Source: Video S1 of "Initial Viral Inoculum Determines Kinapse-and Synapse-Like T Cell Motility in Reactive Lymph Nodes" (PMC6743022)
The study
The authors transfer labelled T cells into C57BL/6 mice, inject a low or high dose of the virus LCMV into the foot hock, and film the draining popliteal lymph node by intravital two-photon microscopy at set times over the next three days, alongside measurements of T cell activation.

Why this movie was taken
It is the no-infection reference for the infected nodes. By the paper's colour key, white cells are polyclonal control T cells, green cells are P14 CD8+ T cells (transgenic receptor for LCMV peptide gp33-41), and blue cells are SMARTA CD4+ T cells (transgenic receptor for LCMV peptide gp61-80). Orange marks high endothelial venules (HEV), labelled by injected anti-PNAd antibody. The caption says a white object in the centre is likely an autofluorescent macrophage, not a T cell. Single panel, rendered from z-stacks with 4 µm spacing, one stack every 20 s; clock in min:s, 00:00 to 19:40. Scale bar 20 µm.

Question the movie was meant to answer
How do the three T cell populations behave in a lymph node without infection, and do they differ from one another?

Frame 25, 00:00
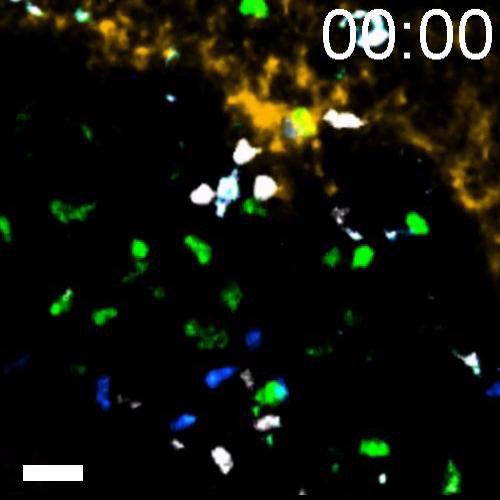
This is the T cell zone of a resting popliteal lymph node, beside high endothelial venules marked by anti-PNAd. From other work, naive T cells roll on PNAd through L-selectin, arrest through CCR7 and LFA-1, cross the venule wall, then crawl over the fibroblastic reticular network for hours, briefly sampling dendritic cells. P14 cells read an LCMV peptide on MHC I and SMARTA cells one on MHC II. With no virus present, neither should meet its agonist, so the movie tests whether they scan like polyclonal cells or differ even without antigen.

The three populations share the parenchyma, mostly as dispersed single cells, with P14 cells the most numerous in view. Many P14 and SMARTA cells are elongated, as expected of polarised, crawling lymphocytes, while others are round and may be pausing or seen end-on. One P14 cell overlaps the PNAd signal; it could be in the venule wall or merely above or below it. Three compact polyclonal cells surround the branched, probably autofluorescent macrophage near the venule, and a P14 and a SMARTA cell overlap deeper in the tissue. Such proximity could be chance or crowding; one time point cannot show speed, direction or contact duration.

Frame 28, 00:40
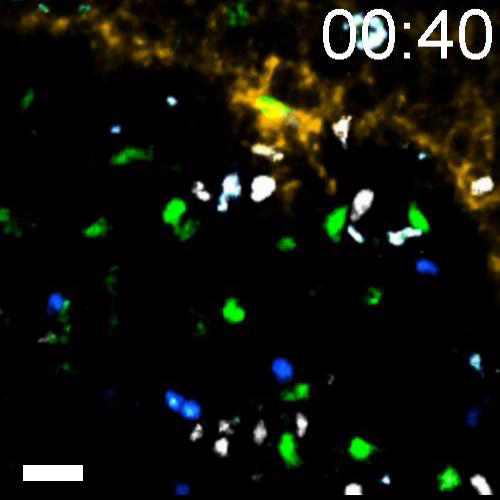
The T cells are already crawling without any viral antigen, as expected if motility is driven by chemokine and stromal cues, such as CCR7 ligands on the reticular network, rather than by agonist. In 40 s many P14 and SMARTA cells shift by about a cell length, alternating round and stretched shapes. The P14 cell on the PNAd signal elongates and advances about 10 µm along the venule, so it is probably crawling on or beside the wall; crossing cannot be judged.

The P14–SMARTA overlap comes apart within 20 s, which favours a chance or very brief encounter. Two SMARTA cells now touch, having moved together from separate positions. Near the macrophage, which stays put, one polyclonal cell hardly moves, another flattens and shifts along the venule edge, and a third dwindles, probably leaving the imaged depth. Pausing and moving cells thus coexist, including nearly stationary P14 cells, and no population yet stands out.

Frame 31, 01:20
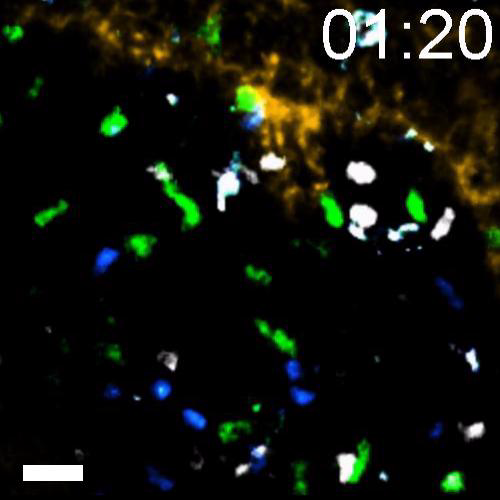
The T cells are searching in a stop-and-go way, with moving and paused cells in the same zone. A rounded P14 cell in mid-parenchyma stretches and travels about 20 µm in 40 s, covering more ground in the second 20 s. A SMARTA cell appears to cover a similar distance, while two P14 cells near the venule barely shift. Because these cells share the same tissue, the difference is probably each cell's own cycle of polarising and pausing, or its local stromal path, rather than antigen.

The two touching SMARTA cells separate within 20 s and are about 15 µm apart by the end, so theirs was a passing contact. Two polyclonal cells move 15–20 µm from the PNAd-labelled region into the parenchyma; they may be recent entrants, but could have been crawling outside the wall. The P14 cell at the venule slides to the edge of the PNAd signal and rounds up beside a SMARTA cell. All three populations include migrating cells, with no clear difference yet.

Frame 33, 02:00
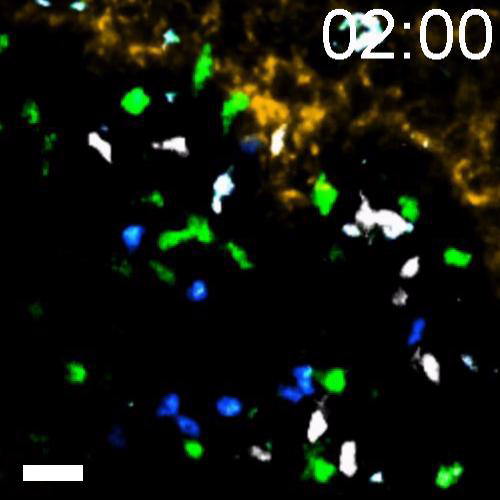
The T cells keep exploring along individual routes rather than streaming together. One polyclonal cell crawls about 20 µm from the venule side into the parenchyma, while another appears to cover about 25 µm in the opposite direction. Opposite paths in one area rule out tissue drift and argue against one dominant attractant gradient; the cells are probably following branches of the reticular network.

A P14 cell squeezes past a SMARTA cell, travels about 15 µm in 20 s, then slows and rounds up with a thin tail still near it. This is probably a passing contact. Several deeper SMARTA cells barely advance and now touch in pairs, yet another, nearer the venules, pauses and then appears to jump about 15 µm. The pausing is thus not shared by all SMARTA cells and need not mean antigen recognition.

Two polyclonal cells close up and touch. At the venule, one P14 cell extends into the parenchyma and another slides to the PNAd edge, so late entry is possible but unproven.

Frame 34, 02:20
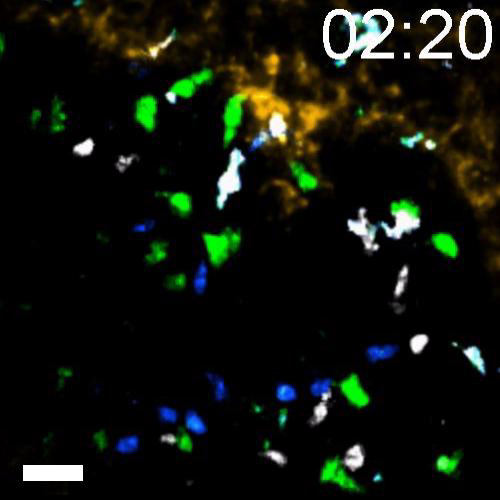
T cell contacts keep turning over in all three populations, as expected when neighbours meet by crossing paths and no cognate antigen holds them together. One touching SMARTA pair separates to about 12 µm within 20 s, and the two joined polyclonal cells also part, one now overlapping a P14 cell. The other SMARTA pair stays close, so slow neighbours persist locally, but a SMARTA cell nearer the venules crawls about 13 µm.

P14 cells beside the venules go different ways: one pushes its narrow end about 6 µm further into the parenchyma while its broader body stays against the PNAd signal, so the narrow end is probably its front here, and another moves about 9 µm back between PNAd-labelled segments. Position beside a venule therefore does not by itself identify a recent entrant.

The probable macrophage lengthens toward the venule while its body stays put. It may be extending a process, as resident phagocytes do elsewhere, though an overlapping cell could look similar.

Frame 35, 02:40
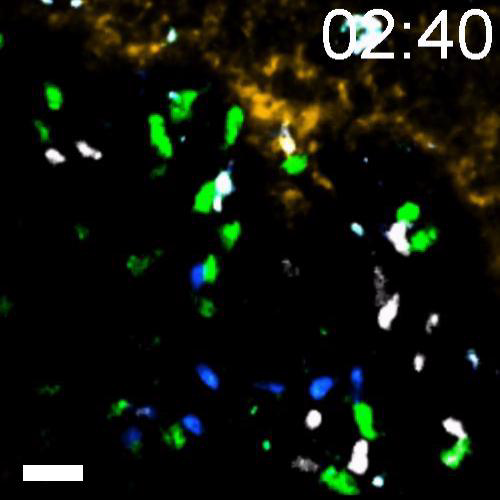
The T cells keep forming and dissolving contacts as they crawl, now with several new P14 encounters. In mid-parenchyma a P14 cell apparently leaves its P14 neighbour and moves about 8 µm to abut a nearly still SMARTA cell, while another P14 cell advances a similar distance to press against the macrophage. Without LCMV neither should mean antigen recognition. Crowding on shared stromal paths probably suffices, and overlap in depth is possible.

The macrophage's extension toward the venule is mostly gone after 20 s, so it was either a brief process now retracted or, equally plausibly, a cell passing over it.

At the PNAd signal, a polyclonal cell and a P14 cell converge and touch. The P14 cell that stretched into the parenchyma now draws in its venule-side end by about 4 µm while its far end holds, as a crawling cell does when it retracts its rear. It has come off the PNAd edge, which fits late entry or crawling outside the wall.

The remaining close SMARTA pair has parted to about 16 µm, so that slow pairing was also temporary. Two polyclonal cells appear to shift 10–13 µm in the same direction, possibly along one path. No population stands out.

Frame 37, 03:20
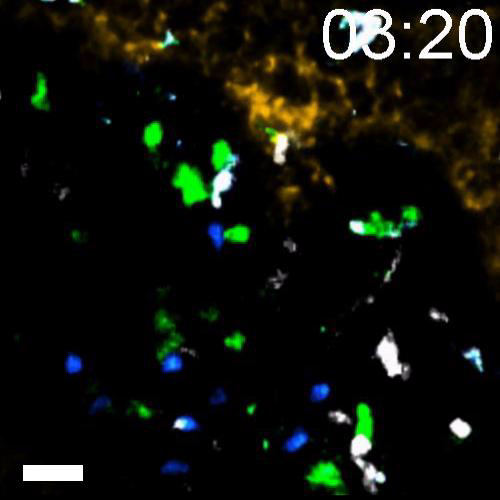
The T cells keep switching between pausing and crawling, and contact with a neighbour does not hold them. The SMARTA cell that was nearly still beside a P14 cell breaks away and speeds up, covering about 5 µm and then 9 µm, and ends against a second P14 cell that has barely moved. Its earlier pause was therefore temporary. Deeper in, a SMARTA cell and a polyclonal cell meet and then separate in opposite directions, the SMARTA cell covering about 14 µm in 20 s.

Some pauses last longer: one deep P14 cell stays in place for the full 40 s against a polyclonal cell, while another polyclonal cell appears to crawl past. Without virus, this is probably local crowding or loss of polarity.

The P14 cell that drew away from the venule crawls on for about 11 µm to the macrophage, so its stretching and rear retraction belonged to a sustained move away from the PNAd signal. The macrophage's extension toward the venule briefly reappears, which slightly favours a real process, though cell overlap remains possible.

At the venule, the P14 cell touching a polyclonal cell shrinks to a sliver, probably leaving the imaged depth. Crossing remains unproven.

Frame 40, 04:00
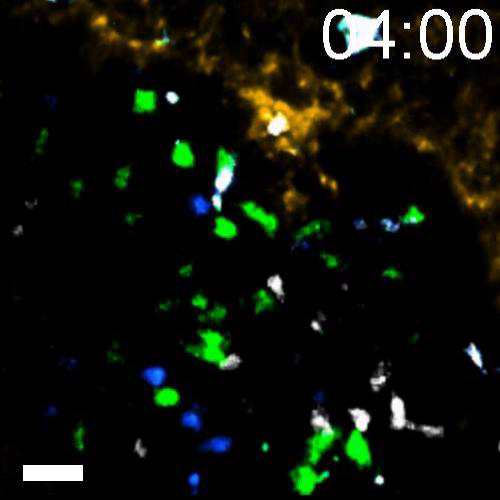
The P14 cells keep crawling and rearranging without antigen. One beside the macrophage apparently slides about 15 µm beneath it in the first 20 s, while another moves a similar distance into the vacated space and then slows. A P14 cell on the macrophage holds its place for the full 40 s, so this contact outlasts most, though crowding or overlap in depth could explain it.

SMARTA and polyclonal cells only seem frozen until 03:40: their signals, like PNAd, are unchanged down to fine texture, so this is probably a repeated image and no evidence that P14 cells are faster. By 04:00 both populations have moved. A SMARTA cell has apparently left its P14 neighbour, ending about 11 µm away near the macrophage.

Deeper in, the lingering P14–polyclonal pair appears to have swapped places, suggesting the cells slid past each other. At the venule, a polyclonal cell has shifted about 8 µm onto the PNAd signal and rounded up. This is movement toward the venule rather than entry, though its position relative to the wall is unclear.

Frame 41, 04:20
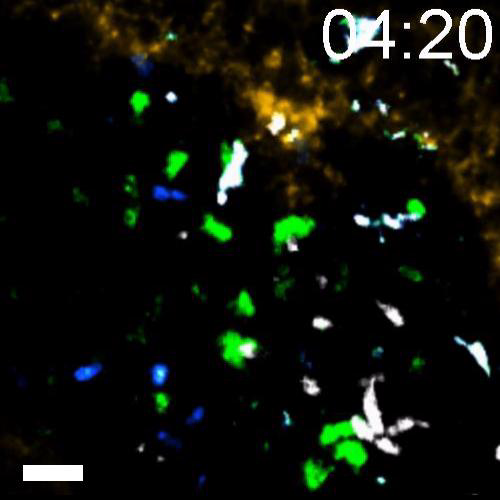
Polyclonal T cells now gather without antigen. Four end up close together beside the P14 cells deep in the zone, after shifts of roughly 3–11 µm from different sides, and at least one touches a P14 cell that hardly moves. Another polyclonal cell appears to leave the same area, so crossing stromal paths explain this better than a shared attractant. The lingering deep P14–polyclonal pair is probably part of this gathering.

A different pair, nearer mid-parenchyma and first touching at 04:00, now overlaps more fully after both cells shift about 7–8 µm, so contact does not stop either cell. Near the macrophage, a SMARTA cell stretches and moves about 11 µm away, while two deeper SMARTA cells barely advance.

The macrophage's arm toward the venule reappears as the P14 cell over it shrinks to a sliver, so that cell may simply have been hiding it. However, several multichannel, probably autofluorescent structures brighten at once along the venule, suggesting a slight depth shift. The polyclonal cell on the PNAd signal stays put.

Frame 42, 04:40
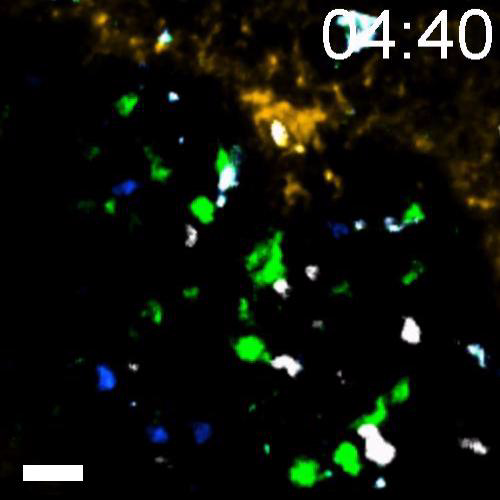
The polyclonal gathering is already breaking up, as expected of crossing paths without cognate antigen. Deep in the zone the four close cells become one compact mass, probably two overlapping cells. Another appears about 30 µm away, possibly a leaver, and a P14 cell now stretches past the mass.

The mid-parenchymal P14–polyclonal pair that met at 04:00 no longer overlaps. The P14 cell rounds up, with a thin process touching a polyclonal cell, which is either the departing partner or a nearby cell that crawled in. Closer to the venule, another P14 and polyclonal cell appear to travel about 14 µm together, probably along one stromal path, so touching does not mean stopping. The SMARTA cell leaving the macrophage covers another 13 µm, while some deeper SMARTA cells shift only a few micrometres.

The macrophage's arm fades as other autofluorescent structures along the venule dim or vanish, so its earlier comings and goings probably reflect depth shifts rather than process movement. The polyclonal cell on PNAd barely moves.

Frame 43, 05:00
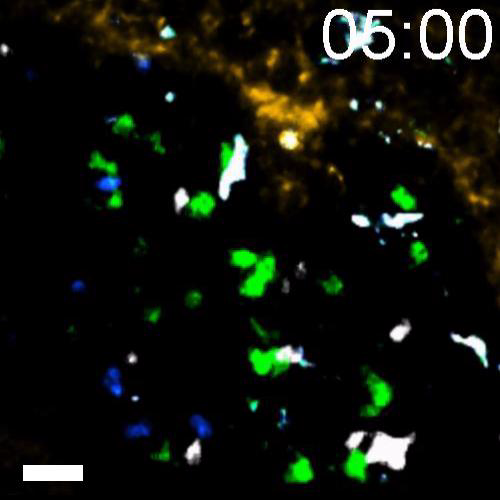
The T cells go on making and dropping contacts without antigen. The compact polyclonal mass deep in the zone opens into a small cell on a barely moving P14 cell and a larger, angular body, supporting the idea that at least two cells had overlapped. The larger body could still contain more than one. The two P14 cells that passed the mass now merge into one crescent-shaped signal, probably sliding over each other.

The P14 cell joined to a polyclonal cell by a thin process shifts about 5 µm, and a P14 lobe now overlaps that neighbour. Near-stationary cells may thus touch repeatedly, though the lobe could be another P14 cell. Closer to the macrophage, a polyclonal cell appears to crawl about 12 µm to a nearly still P14 cell.

The macrophage's arm returns just as other multichannel structures brighten, strengthening the depth-shift explanation. That shift also makes newly visible or fading T cells weak evidence of migration. The polyclonal cell on PNAd moves about 4 µm to its edge and rounds up.

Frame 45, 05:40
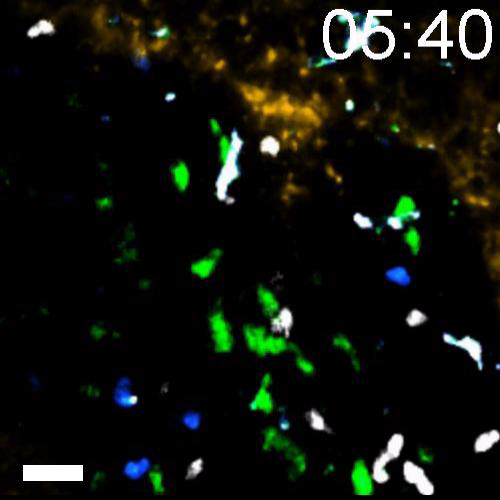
The T cells carry on their stop-and-go search, and P14 contacts again dissolve without antigen. The packed P14 group in mid-parenchyma draws out processes by 05:20 and is more spread out by 05:40, as elongated, polarised cells. The crescent-shaped P14 signal becomes one teardrop that crawls about 11 µm and then 7 µm. Either its two presumed cells parted in depth, or it was a single bent cell.

SMARTA, polyclonal and PNAd signals look unchanged until 05:20, as at 03:40, so this is probably another repeated image. Their stillness there should not be read as slower motility. By 05:40 one deep SMARTA cell has apparently moved about 13 µm, while two neighbours shift only 4–5 µm.

The angular polyclonal body has given way to two elongated bodies, supporting several overlapping cells. The polyclonal cell on PNAd has moved about 6 µm off its edge. Having approached from outside, it probably made an excursion along the venule rather than entering. A SMARTA cell newly visible in the parenchyma may have risen from another depth.

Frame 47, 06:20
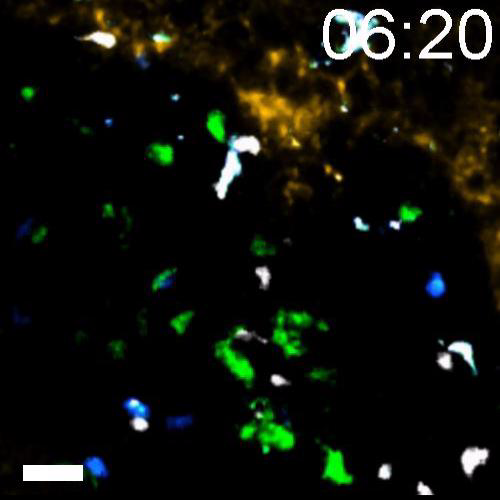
Crawling T cells now show persistent runs in the polyclonal and SMARTA populations, as expected of a lymphocyte that keeps one front-rear axis while following chemokine-rich stroma. A polyclonal cell crosses the P14-rich area in a nearly straight line, covering about 9 µm in each 20 s with its tail trailing behind. One SMARTA cell near the venules and one deep in the zone each advance 13–14 µm over 40 s, while another deep SMARTA cell creeps only a few micrometres. Within-population variation still exceeds any clear difference between populations.

P14 cells regroup without antigen: the two deep ones pack into a lobed cluster, and others above them form a ragged group, probably overlapping cells. A second polyclonal cell leaves the P14 cells and slides onto another P14 cell, so contact again does not arrest it.

The polyclonal cell beside the PNAd signal moves away from it and flattens against the macrophage. There it resembles an arm toward the venule, so passing cells may explain some earlier "arms", alongside depth shifts.

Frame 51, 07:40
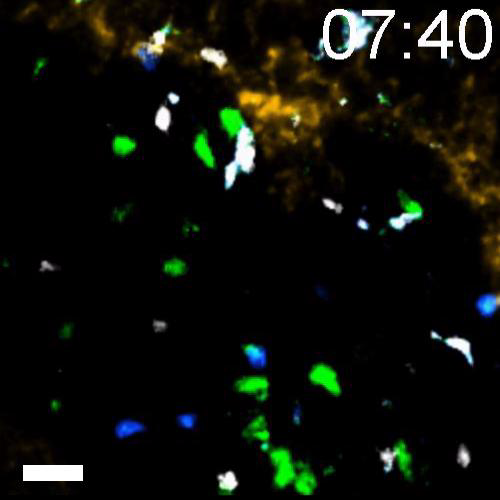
The T cells now show long directed runs in all three populations, beside cells that scarcely move. One SMARTA cell leaves a P14 neighbour and covers about 40 µm in 80 s, near 10 µm per 20 s. It overlaps a second P14 cell on the way and keeps going, so contact costs it no speed. Meanwhile, a deep SMARTA cell shifts only a few micrometres.

A P14 cell apparently crawls a similar distance up past the macrophage, while another stays against it throughout. A third runs about 24 µm in 40 s, then slows and turns, probably losing or reorienting its front. A polyclonal cell travels about 30 µm from the PNAd-labelled area into the parenchyma, which fits late entry or crawling outside the wall.

The ragged P14 group resolves into two compact cells, confirming overlap. Without antigen, these differences probably reflect individual motility cycles and stromal paths rather than receptor specificity.

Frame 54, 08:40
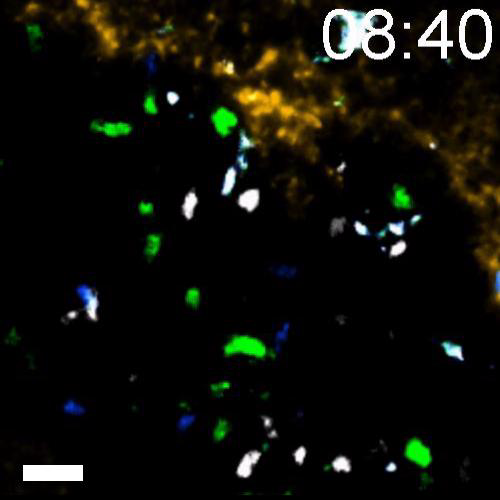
Contact still fails to arrest T cells of any population, as expected without cognate antigen. In mid-parenchyma a P14 cell apparently crawls about 29 µm in 60 s, overlaps a SMARTA cell moving the opposite way, and the two are already parting by 08:40. The tight deep P14 cluster is gone, probably dispersed beyond the imaged volume.

Two neighbouring deep SMARTA cells behave oppositely: one appears to travel about 19 µm while the other stays put, so their shared receptor does not set their pace. P14 cells beside the macrophage differ likewise, one holding its place and another covering about 23 µm.

A polyclonal cell emerges from the macrophage's bulk and then pauses, leaving a slimmer, branched body. This supports the idea that an overlapping cell had thickened it. Another apparently moves about 30 µm from the venule side into the parenchyma.

SMARTA, polyclonal and PNAd signals again repeat at 08:00, so their apparent stillness then does not indicate slower motility.

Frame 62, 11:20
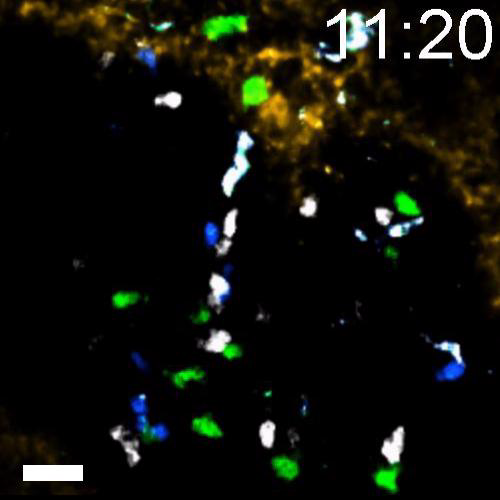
The T cells now mix fast runs with longer pauses among neighbours, showing that antigen is not needed for temporary clustering. Deep in the zone, a SMARTA cell travels about 21 µm in 60 s beside a polyclonal cell, then about 14 µm in the next 20 s as that partner drops away. From 10:20 it stays near other SMARTA cells, probably held by crowding or a lost front. Another SMARTA cell runs about 20 µm, then slows against a probable autofluorescent body.

Below the macrophage, polyclonal, SMARTA and P14 cells gather in a loose column by 11:20, perhaps on one stromal path; a SMARTA cell there has touched polyclonal cells since 10:00, apparently changing partners. The large P14 crescent resolves into several bodies, probably overlapping cells.

A P14 cell beside the venule waits, thins at 10:00, then advances about 14 µm onto the PNAd signal and rounds up. This runs opposite to entry. PNAd texture changes meanwhile, suggesting a depth shift, so crossing cannot be inferred. Each population still contains both slow and fast cells.

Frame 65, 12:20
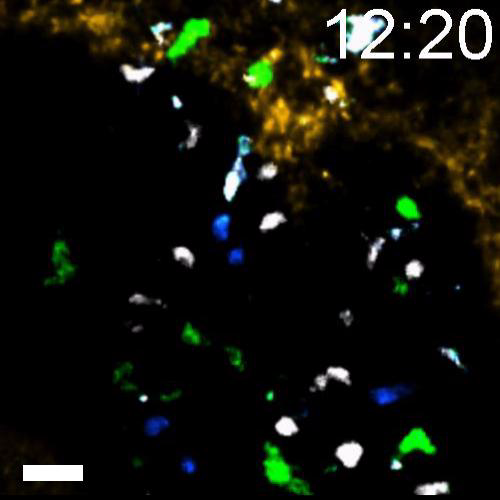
The T cells break up the column and several longer contacts without antigen, so touching and pausing remain reversible. Below the macrophage, two SMARTA cells stay within a few micrometres while their polyclonal neighbours disperse, one apparently moving about 13 µm away. This ends the contacts a SMARTA cell had kept there since 10:00. Polyclonal partners leaving stationary SMARTA cells argues against a shared path carrying everyone along.

The SMARTA cell stalled against the probable autofluorescent body frees itself and accelerates, covering roughly 4, 9 and then 12 µm in successive 20 s steps, as expected when a paused lymphocyte rebuilds a front. Deep in the zone, a touching P14–polyclonal pair separates, each moving about 15 µm in different directions.

One P14 cell crawls about 13 µm along the venule region, another appears to run about 25 µm through the parenchyma, and a third barely moves. Newly bright polyclonal cells may be rising from another depth. Speed still varies within each population.

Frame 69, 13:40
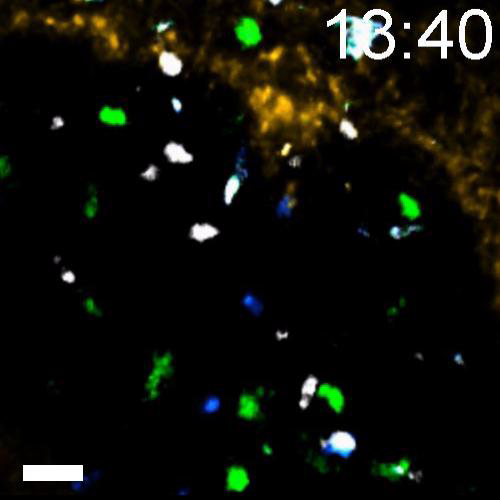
The T cells release one another from pauses without antigen, and traffic beside the venules runs both ways. One P14 cell crawls from the PNAd-labelled area about 40 µm into the parenchyma in 80 s, at 8–12 µm per 20 s. Meanwhile, a second P14 cell waits, then moves about 14 µm further into that area and rounds up, and a polyclonal cell settles at its edge. The first run could be late entry or crawling outside the wall.

Below the macrophage, the two paused SMARTA cells give way to one, by overlap or loss in depth. That cell travels about 20 µm deeper in 60 s, while a polyclonal cell touching it turns away, stretches to about 13 µm and runs, probably rebuilding its front. Deeper, a P14–polyclonal pair meets and stays close, and a SMARTA and a polyclonal cell newly overlap.

One P14 cell barely moves throughout. The macrophage and other autofluorescent bodies brighten and dim together, again suggesting depth shifts. No population separates from the others by speed.

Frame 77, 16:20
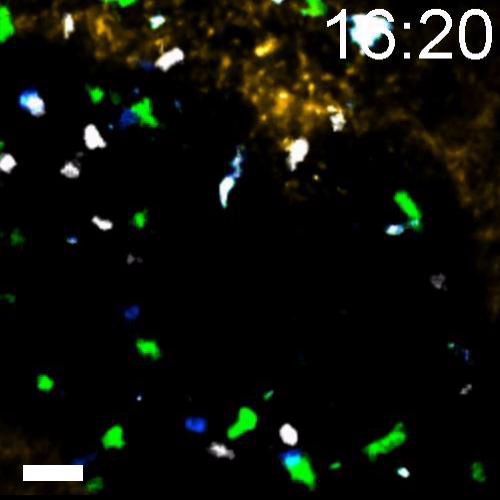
The T cells go on trading contacts without antigen, and the slowest cells now include both P14 and SMARTA cells. The deep P14–polyclonal pair and SMARTA–polyclonal overlap both come apart by 14:40. That P14 cell advances about 12 µm to 15:00, pauses until 16:00, then stretches out, probably rebuilding its front-rear axis. A deep SMARTA cell barely shifts while a P14 cell touches it and leaves, yet another appears to crawl about 22 µm in the 60 s to 15:40. At 16:00 only the P14 signal is new; the rest repeats, so stillness then means nothing.

Nearer the venules, a P14 cell flanked by polyclonal cells from 14:40 has moved on by 16:00 and then meets a SMARTA cell.

The middle of the parenchyma empties of all three populations from about 15:20, although cells remain around it. An autofluorescent body fades too, so a depth shift probably contributes, rather than anything receptor-specific.

The P14 cell that rounded up in the PNAd area crawls about 40 µm along it, at about 4 µm and then 6–9 µm per 20 s, without turning into the parenchyma, so this looks like travel beside the wall. That is faster than the 5 µm/min average inside the perivascular channel (PMC9715433). A polyclonal cell patrols the edge and returns.

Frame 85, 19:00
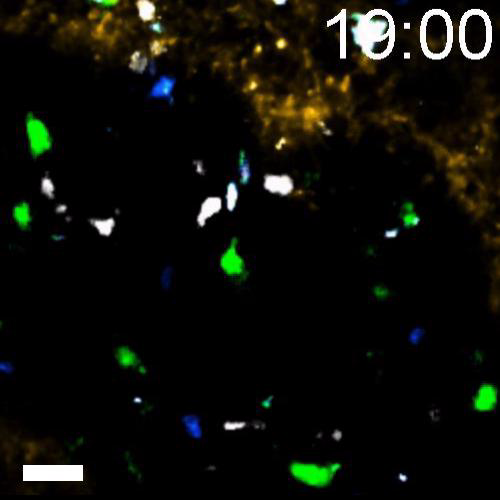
The T cells still alternate runs and pauses without antigen, and cell shape tracks that cycle well in one deep P14 cell. It crawls about 16 µm while elongated, rounds and nearly stops at 17:40, then stretches again and covers about 19 µm by 18:40. It probably loses and rebuilds its front-rear axis.

Another P14 cell leaves its SMARTA neighbour and runs roughly 24 µm toward the macrophage by 17:00, pauses there, and may be the P14 cell later seen beyond it. A SMARTA cell, probably that neighbour, rounds up until 17:40, then stretches and creeps about 13 µm toward the venules. Another SMARTA cell deep in the zone scarcely moves throughout, even after a P14 cell touches it. The 18:20 image repeats the SMARTA and polyclonal signals, so it adds no evidence of pausing.

A deep P14 cell stays against a SMARTA cell until 17:00. A polyclonal cell touches it at 16:40, stands about 3 µm off at 17:00, then overlaps P14 signal from 17:20 to 18:00 while fading, so this is repeated contact whose end may be loss in depth. Polyclonal cells also gather around the macrophage, one after moving about 13 µm in 20 s. Pausing still crosses receptor types, with no clear population difference by eye.

